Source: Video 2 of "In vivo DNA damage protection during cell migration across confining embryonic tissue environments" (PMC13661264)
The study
The authors film neural crest cells in living zebrafish embryos at several positions along the head-to-tail axis, and ask how the surrounding tissue space relates to nuclear shape and nuclear integrity during migration.

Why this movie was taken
It is one of four basic descriptive movies, one per body region; this one covers the anterior trunk, at the first two somites, from 16 hours post fertilization. Embryos carry the Sox10mG reporter, with no perturbation stated. Left panel: overlay of neural crest membranes (magenta), neural crest nuclei (grey) and injected fluorescent dextran filling the extracellular space (cyan). Right panel: nucleus channel alone. Frames are maximum projections of confocal stacks; anterior is left, dorsal is up. The printed clock (hh:mm:ss) runs from 00:00:00 to 04:00:00; frames are probably 3 min apart (the usual interval in the methods). Scale bar 20 µm.

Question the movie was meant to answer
How do these cells move between the premigratory region and the migratory region under the somites, and what shape are their nuclei over that time?

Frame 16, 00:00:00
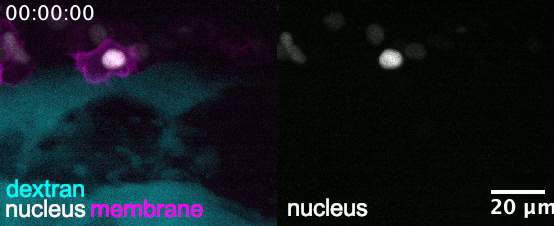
Neural crest cells at the first two somites are still at the dorsal edge of the tissue, and the best-labelled one appears poised to leave. These cells arise at the border of the neural tube, lose their epithelial attachments and crawl ventrally. In the trunk, the early (medial) route runs between the somites and the neural tube [PMC4893160], powered by actin-rich protrusions and guided by contacts with neighbours and matrix. The nucleus is the largest and stiffest organelle, so a narrow gap can force it to deform, and strong squeezing can rupture its envelope. The movie probes this by following nuclear shape while dextran reveals the fluid-filled space between tissues.

The bright cell's nucleus is compact and slightly oval, roughly 8 by 6 µm, so it shows little sign of strong compression in this projection. Its membrane is irregular, with small projections along the ventral side where it borders a broad dextran-filled space, consistent with a cell probing that space before entering it. Farther ventrally, dextran-excluding blocks, probably somites, are separated by a narrow dextran-filled cleft; no labelled nucleus lies among them yet. Dimmer nuclei nearby presumably express less reporter or lie deeper, and one at the anterior edge already looks elongated, so roundness is not universal even at the start.

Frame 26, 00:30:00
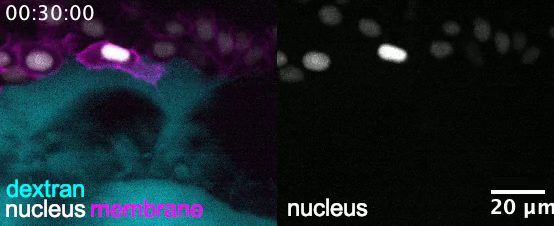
The best-labelled neural crest cell has polarised and begun reaching out of the premigratory region, while its body and nucleus stay behind. It first probes with short-lived processes: an anterior point, then small ventral spikes that appear at changing places from 9 to 15 min and are gone by 18 min. After its membrane meets the anterior neighbour at about 21 min, a branched process appears at the opposite, posterior-ventral corner, and by 27–30 min a broad lamella there spreads into the dextran-filled space toward the cleft between the somites. In zebrafish trunk neural crest, protrusions collapse on contact with other crest cells, suggesting contact inhibition of locomotion [PMC4893160]; that might bias the choice here, but one encounter cannot show it.

The nucleus lengthens from a short oval to a rod about 11 by 5.5 µm as the cell stretches, then tilts toward the lamella. It has not entered the cleft, so squeezing there cannot explain this; cytoskeletal tension or flattening against dorsal tissue probably does. More nuclei become visible posteriorly, consistent with reporter onset or cells moving into the imaged volume.

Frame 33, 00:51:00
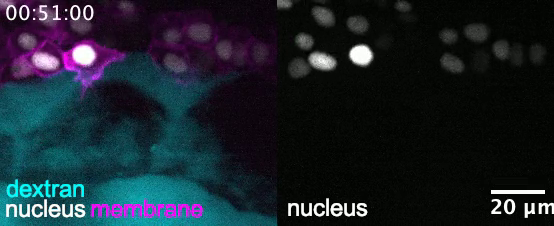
The best-labelled neural crest cell abandons its posterior lamella and repolarises, so that lamella was exploration rather than commitment to the cleft. By 33 min its anterior end meets the neighbour. Over the next 18 min the posterior side retracts and the nucleus moves about 9 µm anteriorly, bringing the two nuclei from about 26 to 15 µm apart. The contact loosens at 42 min, when dextran wedges between the cells, then re-forms as a broad membrane-rich border. Contact in zebrafish trunk chains is sustained but dynamic even though protrusions collapse on touching [PMC4893160], so this border does not rule out contact inhibition; adhesion there probably helps anchor or pull the cell.

Ventral probing then takes over: a short process at 39 min gives way to fine spikes, and by 51 min a broader, spike-tipped protrusion reaches over the anterior somite. A dim posterior cell also begins extending membrane above the cleft.

The nucleus shortens at 39 min, lengthens again, then becomes nearly round, about 8 µm, as the cell shortens. Such reversibility fits changing cytoskeletal tension rather than lasting confinement, although turning within the projection or early preparation for division could contribute. No nucleus has yet moved ventrally.

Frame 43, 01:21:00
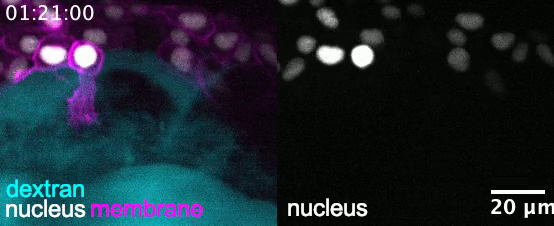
The best-labelled neural crest cell now commits to a ventral leading process, while its cell body stays behind. The probe forks by 57 min, splits into fine spikes by 60–66 min, then consolidates by 72 min into one process, about 20 µm long and broadly spread at its tip by 81 min. Branched actin presumably widens this front while matrix adhesions stabilise it. The posterior corner retracts over the same period and the cell body rounds up, consistent with resources shifting to one front.

Its nucleus stays nearly round, about 8 µm across, above the process's narrow neck. Protrusion therefore precedes nuclear transport, and the neck has not yet squeezed the nucleus. Rounding could also precede division, but no chromosome condensation is resolvable.

Posteriorly, a dim nucleus moves roughly 9 µm ventrally and posteriorly and ends elongated near the cleft, with membrane extending around it. This is the first visible ventral nuclear movement; confinement could be shaping it, but its faintness and the projection limit that reading.

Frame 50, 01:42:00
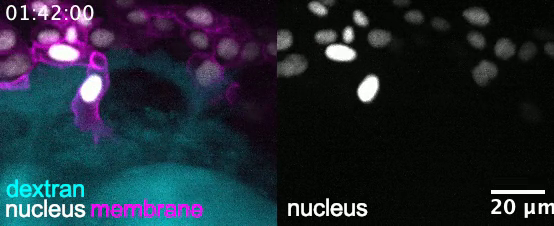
The lead neural crest cell now passes its nucleus through the neck into its ventral process. The nucleus first forms a small ventral point (01:24–01:27), becomes pear-shaped with a narrow nub by 01:33, and stretches into a rod about 12 by 5.5 µm at 01:36. It travels roughly 10 µm in the six minutes to 01:39, then stalls and relaxes to an oval of about 10 by 7 µm. This sequence suggests transient squeezing at a constriction. Dextran still lies on both sides of the neck in projection, so the tight point could be the cell's own neck and its adhesions or tissue above or below it, rather than an obvious slit. Forward pull or rear actomyosin contraction probably drives it. A nucleus-free, membrane-bounded remnant stays dorsally, so the rear has not yet retracted.

At the cleft, the faint nucleus that first moved ventrally travels on, about 15 µm ventrally and posteriorly, so a second, dimmer cell migrates in parallel. At the anterior edge a membrane-rich process spreads into the dextran-filled space.

Dorsally, a neighbouring cell divides: its chromatin clumps from 01:24 and forms two compact masses by 01:36. The lead cell's earlier rounding thus preceded translocation, not division. The marker stays on condensed chromosomes, as expected of the histone H2B fusion in this line [PMC4893160], and would be a poor reporter of envelope rupture.

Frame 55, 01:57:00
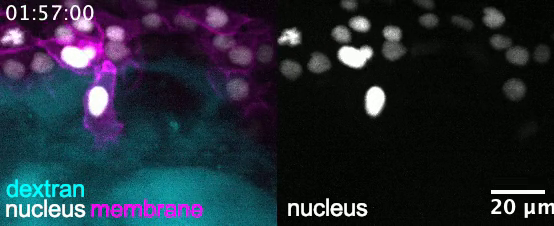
The lead neural crest cell is now consolidating rather than advancing its front. The front cycles between a posterior spike (01:45), a blunt end and a broad, short edge, with no net ventral gain. The whole field drifts about 5 µm posteriorly; relative to dorsal neighbours, the lead nucleus creeps only about 3 µm ventrally, toward the stationary front. It keeps its oval shape, roughly 11 by 7 µm, and aligns with the process, so the strong deformation seems confined to the passage. The dorsal remnant collapses from an open ring to a compact, membrane-rich tail, consistent with rear contraction against a persisting attachment.

Posteriorly, a second and brighter nucleus follows the faint one toward the cleft. It becomes elongated and indented (01:45–01:51), then moves ventrally and rounds to about 8 µm, another apparently transient, reversible deformation. The faint nucleus ahead of it moves a further 7 µm ventrally.

Dorsally, another cell's chromatin clumps by 01:54–01:57, indicating mitotic entry. The bilobed bright nucleus is two nuclei overlapping in projection, not a herniation: a daughter of the earlier dorsal division lies against its neighbour. Two dim anterior nuclei also separate without condensing, probably having overlapped.

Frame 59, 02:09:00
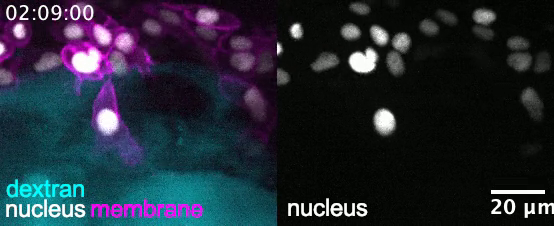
The lead neural crest cell resumes ventral migration, with its front, nucleus and rear now moving together. Its nucleus descends about 8 µm in 12 min, more than its neighbours' drift of roughly 2 µm, while the front extends ventrally and posteriorly. The compact rear thins into a taper still reaching the dorsal cluster, suggesting lingering adhesion being stretched and released. The nucleus rounds from about 11 by 7 to 9 by 7.5 µm while moving, so translocation here needs no strong squeezing, and its shape has recovered since the neck.

Near the cleft, the brighter of the two posterior nuclei moves ventrally and posteriorly again and elongates to roughly 13 by 7 µm, narrowing ventrally by 02:09. Its earlier rounding was thus a pause between deformations, probably reflecting renewed pulling or a tighter gap. The faint nucleus ahead of it brightens and narrows to a bar about 7 by 3.5 µm lying along the body axis at 02:06, consistent with a metaphase plate seen edge-on, although it is too dim to exclude flattening.

Dorsally, the condensed chromatin passes through a ring-like arrangement and separates into two masses by 02:09, consistent with anaphase. The bright pair of nuclei separates briefly at 02:03, confirming overlap, while their cluster sends short spikes ventrally, perhaps probing the vacated route.

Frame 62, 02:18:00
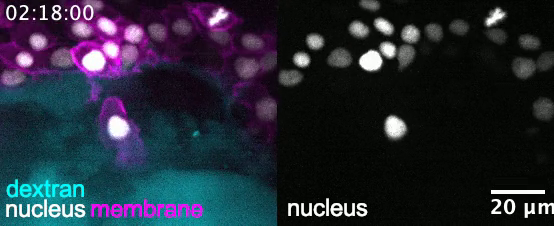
The lead neural crest cell now frees its rear. The taper that reached the dorsal cluster shortens slowly until 02:15, then pulls in about 4 µm by 02:18 and becomes blunt, with a clear gap behind it. That abrupt retraction suggests an adhesion letting go under actomyosin tension. A posterior spike at the front comes and goes, and the nucleus descends only about 2–3 µm relative to its neighbours, keeping a slightly angular, near-round shape of about 9 by 8 µm.

Beside the exit route, a dim dorsal nucleus bends, then draws into a ventral point, much like the lead nucleus before its passage, so a follower may be starting. The bright cluster keeps a ventral process there. The bright nucleus stays notched once its neighbour separates, then rounds by 02:18; my overlap explanation was therefore incomplete, since it was also indented.

Near the cleft, the elongated nucleus rounds again to about 8 µm. Ahead of it, the faint bar gives way to two small masses about 10 µm apart by 02:15, separated along the dorsoventral axis at right angles to the bar, and both persist. This supports division of a cell already well into the ventral territory. Anteriorly, the daughter chromatin of the dorsal division decondenses into round nuclei, while a posterior dorsal cell condenses its chromosomes into a bar, consistent with prometaphase or metaphase.

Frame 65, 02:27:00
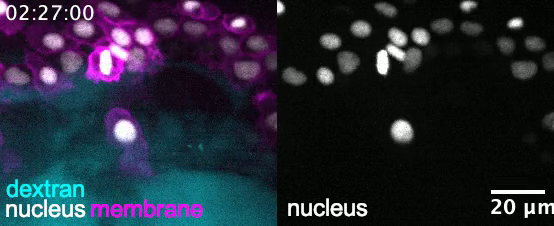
The bright neural crest cell of the dorsal cluster enters mitosis instead of following the leader. Its nucleus turns lumpy by 02:21 and its chromosomes align into a bar about 9 by 4 µm by 02:27, consistent with metaphase viewed edge-on. The ventral process fades as the membrane gathers around the rounded body, as expected when mitotic cells loosen adhesions and stiffen their cortex. Its rounding at 02:18 was therefore probably mitotic entry, not shape recovery.

The adjoining nucleus, a daughter of the earlier dorsal division, flattens progressively into a smooth rod without condensing visibly, probably pressed by the rounding cell, although turning could contribute. The dim nucleus beside the exit route loses its ventral point, weakening my follower suggestion.

The posterior dorsal cell separates its chromatin by 02:24; the masses are about 18 µm apart and separately membrane-bounded by 02:27, consistent with cytokinesis.

The dextran-filled space that separated the dorsal crest from the anterior somite has thinned from about 10 µm just after 01:15 to about 4–5 µm, so the exit the leader used is closing down. Dextran also dims more generally, so the amount of narrowing is uncertain.

The lead nucleus stays near-round and merely drifts with its neighbours, while its front extends roughly 3 µm and its rear shortens.

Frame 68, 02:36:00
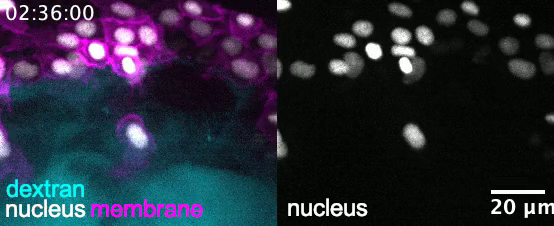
The bright cluster cell completes chromosome segregation, splitting along the anterior-posterior axis, perpendicular to its metaphase plate. Its chromatin is already about 10 µm apart at 02:30 and roughly 13 µm apart by 02:33, when separate membranes surround the daughters, consistent with cytokinesis. By 02:36 the anterior daughter nucleus has rounded and expanded to about 6 µm, while its sister remains narrow beneath the flattened nucleus. That neighbour turns to lie along the body axis and stays about 4 µm thick, so its flattening outlasts the mother's rounding; crowding by the posterior daughter may maintain it. A short membrane point below this daughter suggests it is resuming ventral probing.

At the posterior edge, the brighter cell that left by the cleft also enters mitosis: its round nucleus becomes clumped at 02:30–02:33 and a compact, nearly doubly bright bar by 02:36. It is partly out of view, but this looks like a second division within the ventral territory.

The lead cell withdraws its posterior front tip and its front begins to point anterior-ventrally. Its nucleus shifts a few micrometres posteriorly and ventrally, elongating to roughly 9.5 by 6 µm, and opens a gap from the rear membrane. This probably reflects internal nuclear repositioning, since no constriction is visible.

Another labelled migratory cell enters at the anterior edge, already at the leader's ventral level.

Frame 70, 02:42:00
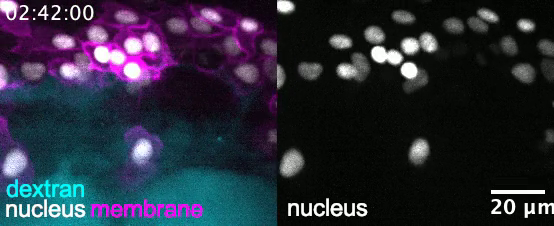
The two migratory neural crest cells advance, while the dorsal cluster rearranges after division. The lead nucleus descends about 6 µm, exceeding its dorsal neighbours' drift of roughly 1–2 µm, and its rear follows by 4–5 µm. The gap I attributed to internal repositioning thus preceded whole-cell movement. Its nucleus stays oval but changes tilt, probably through rotation or altered cytoskeletal pull. The anterior-edge cell's nucleus moves about 7 µm ventrally and, by 02:42, appears as a broad oval, now ventral to the leader.

Dorsally, the flattened nucleus thickens by 02:39, then slides about 3–4 µm anteriorly and becomes nearly round beside the anterior daughter. Its recovery as it clears the posterior daughter supports local crowding as the cause of flattening, though turning could contribute. That daughter's nucleus also rounds to about 6 µm, consistent with post-mitotic expansion.

Beneath it, the dim nucleus forms an anterior-ventral nub at 02:39 that broadens into a wedge by 02:42. This resembles the leader's early squeezing and revives the follower idea, but overlap obscures its outline.

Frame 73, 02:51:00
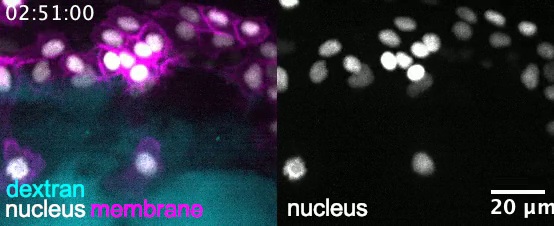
The migratory neural crest cell at the anterior edge enters mitosis after reaching the ventral level of the leader. Its nucleus shifts from a smooth oval to lumpy chromatin by 02:48, then to a clumped ring about 8 µm across by 02:51, consistent with a prometaphase rosette viewed along the spindle axis. With the two posterior cells, at least three migrating cells have now probably entered mitosis after leaving the premigratory region. In more posterior trunk, most chain leaders migrate first and divide later, whereas most followers divide first [PMC9129880]. This cell keeps some membrane extension dorsally, so any rounding is incomplete.

The lead nucleus descends about 4 µm, mostly after 02:45, and rounds to about 8 µm as its rear follows. Its front now extends anterior-ventrally, so the cell is turning. Without visible chromatin clumping, the rounding looks like shape relaxation during migration.

Dorsally, the dim nucleus beneath the posterior daughter keeps its bent wedge, with the nub still pointing anterior-ventrally, but only drifts with its neighbours. Its cell may be stalled at the exit. Another dim nucleus, farther anterior, slides ventrally past a brighter one and curves into a bean, probably from crowding. The bright cluster extends a ventral spike at 02:45 that soon shortens, suggesting continued probing.

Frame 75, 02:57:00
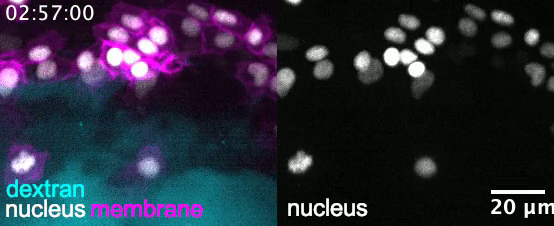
The anterior migratory neural crest cell progresses through mitosis while the leader pauses. Its prometaphase ring breaks into a lobed chromatin mass by 02:54, then narrows to an uneven, oblique bar about 9 by 6 µm by 02:57, consistent with chromosomes congressing toward a metaphase plate, still incompletely aligned. Most of its dorsal extension withdraws, so rounding is now catching up with chromosome condensation.

The lead nucleus stays round, 7–8 µm, and descends only 1–2 µm as the cell's dorsal rear shortens; its anterior-ventral process persists, so the cell has reoriented while its nucleus waits.

Dorsally, the dim nucleus at the exit swings its tapered end from anterior-ventral to nearly ventral and lengthens it slightly. This modestly favours a follower being drawn toward the gap, though its body has not descended. In the bright cluster, the nucleus that flattened beside the dividing cell now sits between the two daughters and passes from an upright oval to a teardrop, suggesting renewed crowding, while membrane processes from the cluster reach posteriorly.

The anterior bean-shaped nucleus rounds again, another reversible deformation, whereas a posterior nucleus becomes deeply notched; local pressure or overlapping nuclei could explain that.

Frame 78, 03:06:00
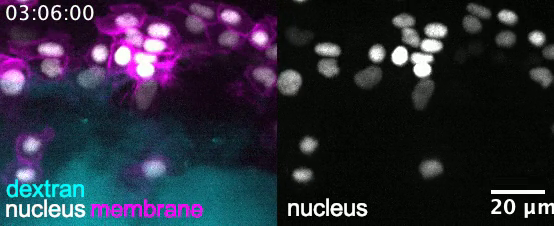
The migratory anterior cell completes segregation, a clear view of a neural crest cell dividing within the ventral territory. Its chromatin is already about 9 µm apart at 03:00 and 11 µm by 03:03, along a mainly dorsoventral axis. By 03:06 the daughter nuclei are rounding and enlarging, and the dorsal daughter extends a short process, an early sign of renewed protrusion.

At the exit, the dim nucleus finally descends. It barely moves until 03:03, then advances about 3 µm ventrally while the bright nucleus above stays put, becoming an elongated oval of roughly 12 by 7 µm as its tapered tip broadens. This strengthens the follower idea; pulling through a tight exit probably shapes it. No dextran-filled layer is now resolvable between the dorsal crest and the somite here, whereas the leader left when several micrometres were visible.

In the bright cluster, the middle teardrop nucleus slides about 6 µm posteriorly and flattens abruptly by 03:03 into a rod about 9 by 4 µm, sandwiched between neighbours. This is the same nucleus that flattened beside the dividing cell, so crowding can probably deform a nucleus repeatedly before migration. Anterior-ventral spikes extend, then fade. The posterior notched nucleus regains an oval outline. The leader's nucleus mostly drifts and its dorsal rear disappears, leaving the anterior-ventral process as its main extension.

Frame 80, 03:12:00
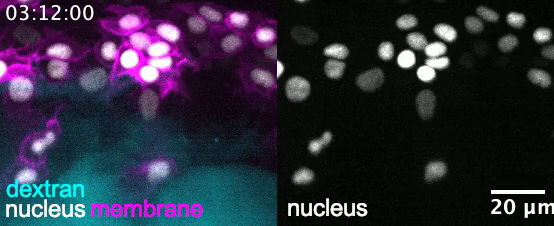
The dorsal daughter of the recent migratory division is now squeezing its nucleus into its new leading process, heading dorsally and posteriorly, away from its sister. Its nucleus stays compact with a small point toward the process at 03:09. By 03:12 it is a dumbbell about 11 µm long, with a waist roughly 2–3 µm wide, while the process reaches dorsally as a thin, branched extension. The two lobes lie inside one cell outline minutes after cytokinesis, so another division is very unlikely. Forward pull or rear contraction probably forces the nucleus through a tight gap. This is the sharpest nuclear constriction so far, and it occurs within the ventral territory, but envelope integrity cannot be judged from this marker.

The follower's nucleus descends about 3–4 µm, roughly twice its bright neighbour's drift, opening a gap behind it. It remains a ventrally tapered oval of about 11 by 7 µm, consistent with continued exit.

Above it, the flattened nucleus slides about 4 µm posteriorly relative to its neighbour but stays thin and slightly bent, so partial release has not restored its shape. The leader mainly drifts.

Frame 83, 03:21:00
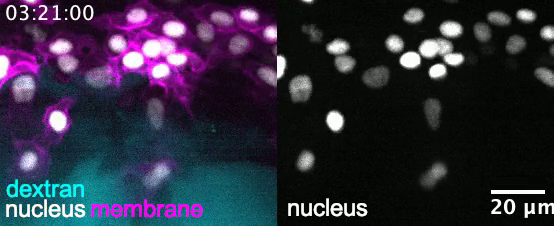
The dorsal daughter of the migratory division pulls its nucleus through the constriction and restores its shape within minutes. The trailing lobe shrinks to a dim tail by 03:15, while the nucleus advances about 6 µm; it then slows and becomes a smooth oval of about 8 by 6.5 µm. Its brightening may reflect a shallower position or compaction, so it cannot indicate envelope integrity. Its sister also moves about 6 µm dorsally and rounds, so both daughters temporarily reverse the ventral trend.

The leader's nucleus now deforms again: a dim anterior-ventral tail at 03:15 grows into a lobe, giving a waisted rod about 11–12 µm long. The lobe points the way the cell's anterior-ventral process has pointed since before 02:51, so the nucleus is probably being drawn after a protrusion that preceded it, although the cell body barely advances.

The follower descends about 3–4 µm, leaving the bright cluster behind, and its nucleus narrows ventrally, supporting continued squeezing or traction. Above it, the flattened nucleus thickens only slightly as it slides posteriorly.

A dim anterior dorsal nucleus breaks into clumps by 03:18, probably entering mitosis, though fragmentation during cell death remains possible.

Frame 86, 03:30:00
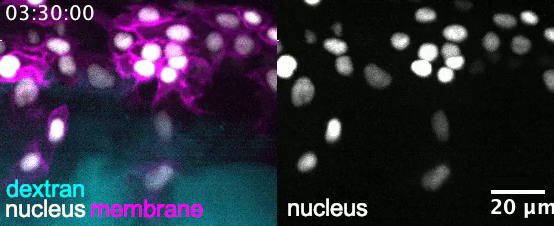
The follower keeps descending toward the leader while its nucleus recovers from the tapered shape, suggesting it has cleared the tightest part of the exit. The nucleus moves about 4–5 µm ventrally, exceeding most dorsal neighbours' drift, as its narrow ventral end broadens to give a rod about 12 by 6 µm. It remains elongated, so traction or mild confinement probably persists. Behind it, the bright cluster extends several ventral spikes toward the vacated route, but none of its nuclei has followed.

The leader barely advances; its nuclear waist fills in, leaving a thicker oblique rod, so this constriction was also transient.

The dorsal daughter of the migratory division reverses: its nucleus moves about 3–4 µm ventrally and narrows to roughly 9 by 5.5 µm, while its dorsal membrane tip stays put. Internal repositioning or early repolarisation could explain this.

Anteriorly, the clumped dim chromatin resolves into two masses about 10 µm apart by 03:30, favouring mitosis over cell death.

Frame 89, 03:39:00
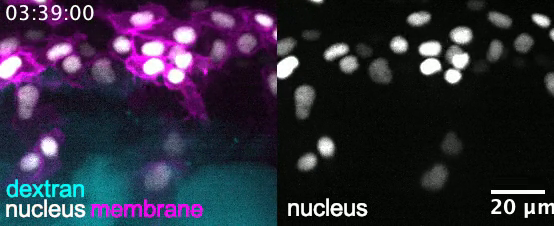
The follower now breaks through toward the leader and its nucleus relaxes. The nucleus becomes slightly waisted at 03:33, makes its largest ventral step (3–4 µm) by 03:36, then slows and rounds to roughly 8 µm. Brief squeezing followed by release, as in the leader, would explain this, though turning could contribute. The leader holds position as its nucleus broadens, so the distance between the two nuclei falls from about 19 to 14 µm.

The dorsal daughter of the migratory division moves about 6 µm ventrally toward its stationary sister, and its dorsal membrane tail shortens. This favours true repolarisation over the internal repositioning I considered; its nucleus also becomes rounder.

Farther anterior, a dim nucleus at the dorsal exit changes from a broad oval to a pear, then a bowling-pin shape about 12 µm long with a narrow ventral lobe, suggesting another cell starting to squeeze ventrally. The bright cluster gathers its spikes into one broader posterior-ventral process, but its nuclei stay dorsal.

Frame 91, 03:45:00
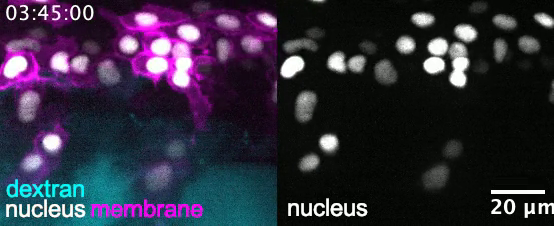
The bright cluster consolidates ventral outreach while its nuclei stay dorsal, repeating the protrusion-before-nucleus order seen in the leader. Its broad process swings from posterior-ventral to more directly ventral and gains roughly 3–4 µm, and its tip now nears the follower's level. Shorter neighbouring spikes fade by 03:45, consistent with one front becoming dominant.

At the anterior exit, the bowling-pin nucleus fills its narrow lobe and becomes a thicker rod about 12 µm long, with only 1–2 µm of net descent. It may be settling after entering the gap, but this is not yet clear passage.

Dorsally, a bright anterior nucleus tilts, slides about 4 µm ventrally beside its neighbour and becomes notched on the facing side, suggesting mutual pressure. Nearby, a dim nucleus appears as a thin, bowed rod, though overlap could contribute.

The follower edges to about 12 µm from the stationary leader and remains rounded. The dorsal daughter's approach to its sister stops, and a dorsal spike reappears, suggesting unsettled polarity.

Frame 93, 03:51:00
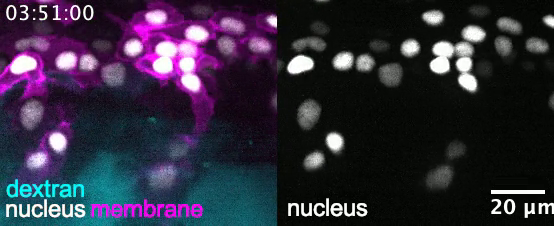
The bright cluster now starts moving a nucleus toward its ventral process, so transport is beginning to follow protrusion. The lowest nucleus is round and pressed against its neighbour at 03:45. By 03:51 it has separated slightly and become a teardrop about 8.5 by 6 µm, pointing ventrally and posteriorly into the base of the process. Most of its roughly 2.5 µm ventral shift comes after 03:48, so this is entry rather than passage; forward traction or rear contraction could shape it. The process barely lengthens, but membrane near its tip approaches the follower, suggesting possible contact.

At the anterior exit, the rod-shaped nucleus descends about 3 µm and broadens to an oval of roughly 11 by 8.5 µm. This now favours passage beyond the tightest part and another reversible deformation. Above it, the brightest anterior cell extends a thick ventral process toward the vacated space. Its nucleus lengthens along the body axis but stays dorsal.

The notched nucleus rounds again, while the leader, follower and migratory daughters mainly drift.

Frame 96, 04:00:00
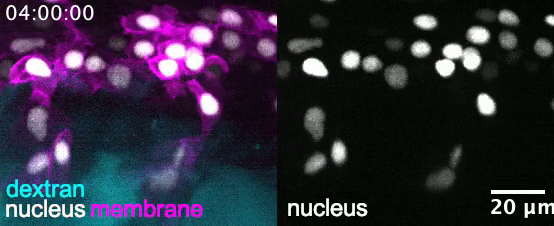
The bright cluster finally sends a nucleus out through its ventral process, repeating the leader's sequence of squeeze, passage and recovery. The nucleus narrows ventrally at 03:54, becomes a faintly waisted rod about 11 by 4.5 µm at 03:57, then makes its largest step and shortens to an oval of about 8 by 6 µm by 04:00. It moves roughly 9 µm relative to its neighbours, while membrane trailing dorsally suggests the rear is still attached.

Below it, the follower's rounded nucleus becomes an upright, then oblique, bar about 8 by 3 µm, pointing at the leader. Its total signal hardly changes while its peak rises about 1.7-fold, so the same chromatin fills a smaller projected area. A metaphase plate or flattened nucleus seen edge-on explains this at least as well as renewed squeezing; no separation is seen before the movie ends. Membrane along its dorsal and posterior side now meets the tip of the cluster cell's process in projection.

The anterior-exit nucleus descends about 3 µm and becomes indented, so my reading that it had passed the tightest part was premature. The migratory dorsal daughter resumes ventral movement and its nucleus elongates. At this level, nuclear deformation therefore looks episodic and mostly reversible; envelope integrity remains untested.

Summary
Neural crest cells leave the crowded dorsal premigratory region by first extending a membrane process ventrally, then moving the nucleus into it and retracting the rear. The brightest cell probed in several directions until about 00:51 and committed to one ventral process by 01:12–01:21. Its nucleus passed the neck at 01:33–01:39, and the rear detached by 02:18; from about 02:36 its front turned anterior-ventrally and after 02:51 it hardly advanced. A faint cell and then a brighter one left posteriorly, near the cleft between the somites, from about 01:00 and 01:45. A dimmer follower left near the leader's route from about 03:03, its nucleus rounding by 03:39, and a bright cluster cell sent its nucleus out at 03:54–04:00. Progress alternated steps with pauses, and one migratory daughter temporarily moved dorsally. Traction from the front and actomyosin contraction at the rear probably drive these steps, but neither was labelled. Divisions continued in the premigratory region, and three cells probably divided in the ventral territory: the faint posterior cell (about 02:06–02:15), the brighter posterior cell at the edge of view (from 02:30), and, most clearly, an anterior cell (02:48–03:03). Nuclei went from round or oval to pear-shaped, waisted or rod-like, and mostly recovered within minutes.

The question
Partly answered. The movie clearly shows movement: cells leave individually but loosely follow one another, with the process leading and the nucleus lagging (leader, 01:21–01:39; cluster cell, 03:39–04:00). Nuclei are usually round or oval, with brief tapering, waisting or elongation at exit (01:33–01:36, 03:57) and again within the migratory region (03:12, 03:21). Recovery is often visible (01:39, 03:39, 04:00). The follower's thin bar at 03:57–04:00 may be a metaphase plate or an edge-on nucleus rather than a squeezed one.

The cause of deformation is less clear. The dextran-filled layer above the anterior somite thinned from about 10 µm at 01:15–01:30 to below detection by about 02:42, although dextran also dimmed generally. Yet the leader's nucleus deformed while that layer was still open and dextran bordered its neck, so visible space alone does not predict deformation in this movie. Projections hide depth, so overlap or turning can mimic shape change, the gap around each nucleus cannot be measured, and exact position under the somites is uncertain. Envelope integrity cannot be judged with a chromatin marker.

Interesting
1. The nucleus trails the committed process by roughly 20 minutes, then passes in a few. Nuclear transport may limit exit. Confidence is moderate, from two clear cases; the leader's later anterior-ventral turn (process by 02:51, nuclear lobe by 03:15–03:21) fits the same order. Imaging myosin and matrix adhesions, then disrupting nucleus–cytoskeleton (LINC) coupling or softening nuclei by lowering lamin A/C, would test this.

2. The dorsal daughter of the anterior migratory division showed the sharpest constriction (03:12), about 12 minutes after its chromatin was first seen separated from its sister's. A newly rebuilt envelope may be unusually deformable. The shape is fairly certain, the link to division speculative. Migrating then dividing is typical of chain leaders in more posterior trunk [PMC9129880], so such early post-mitotic squeezing might be common. Comparing post-mitotic and interphase nuclei in 3D, with lamin and envelope-leakage reporters, would test it.

3. One nucleus flattened twice within the premigratory cluster, beside a mitotic cell and its daughters (02:24–02:36) and again between neighbours (03:03). Crowding may load nuclei before migration begins. Confidence is low to moderate because overlap and turning remain possible. Volumetric imaging, blocking division, or ablating one neighbour to see whether the nucleus rounds would test it.

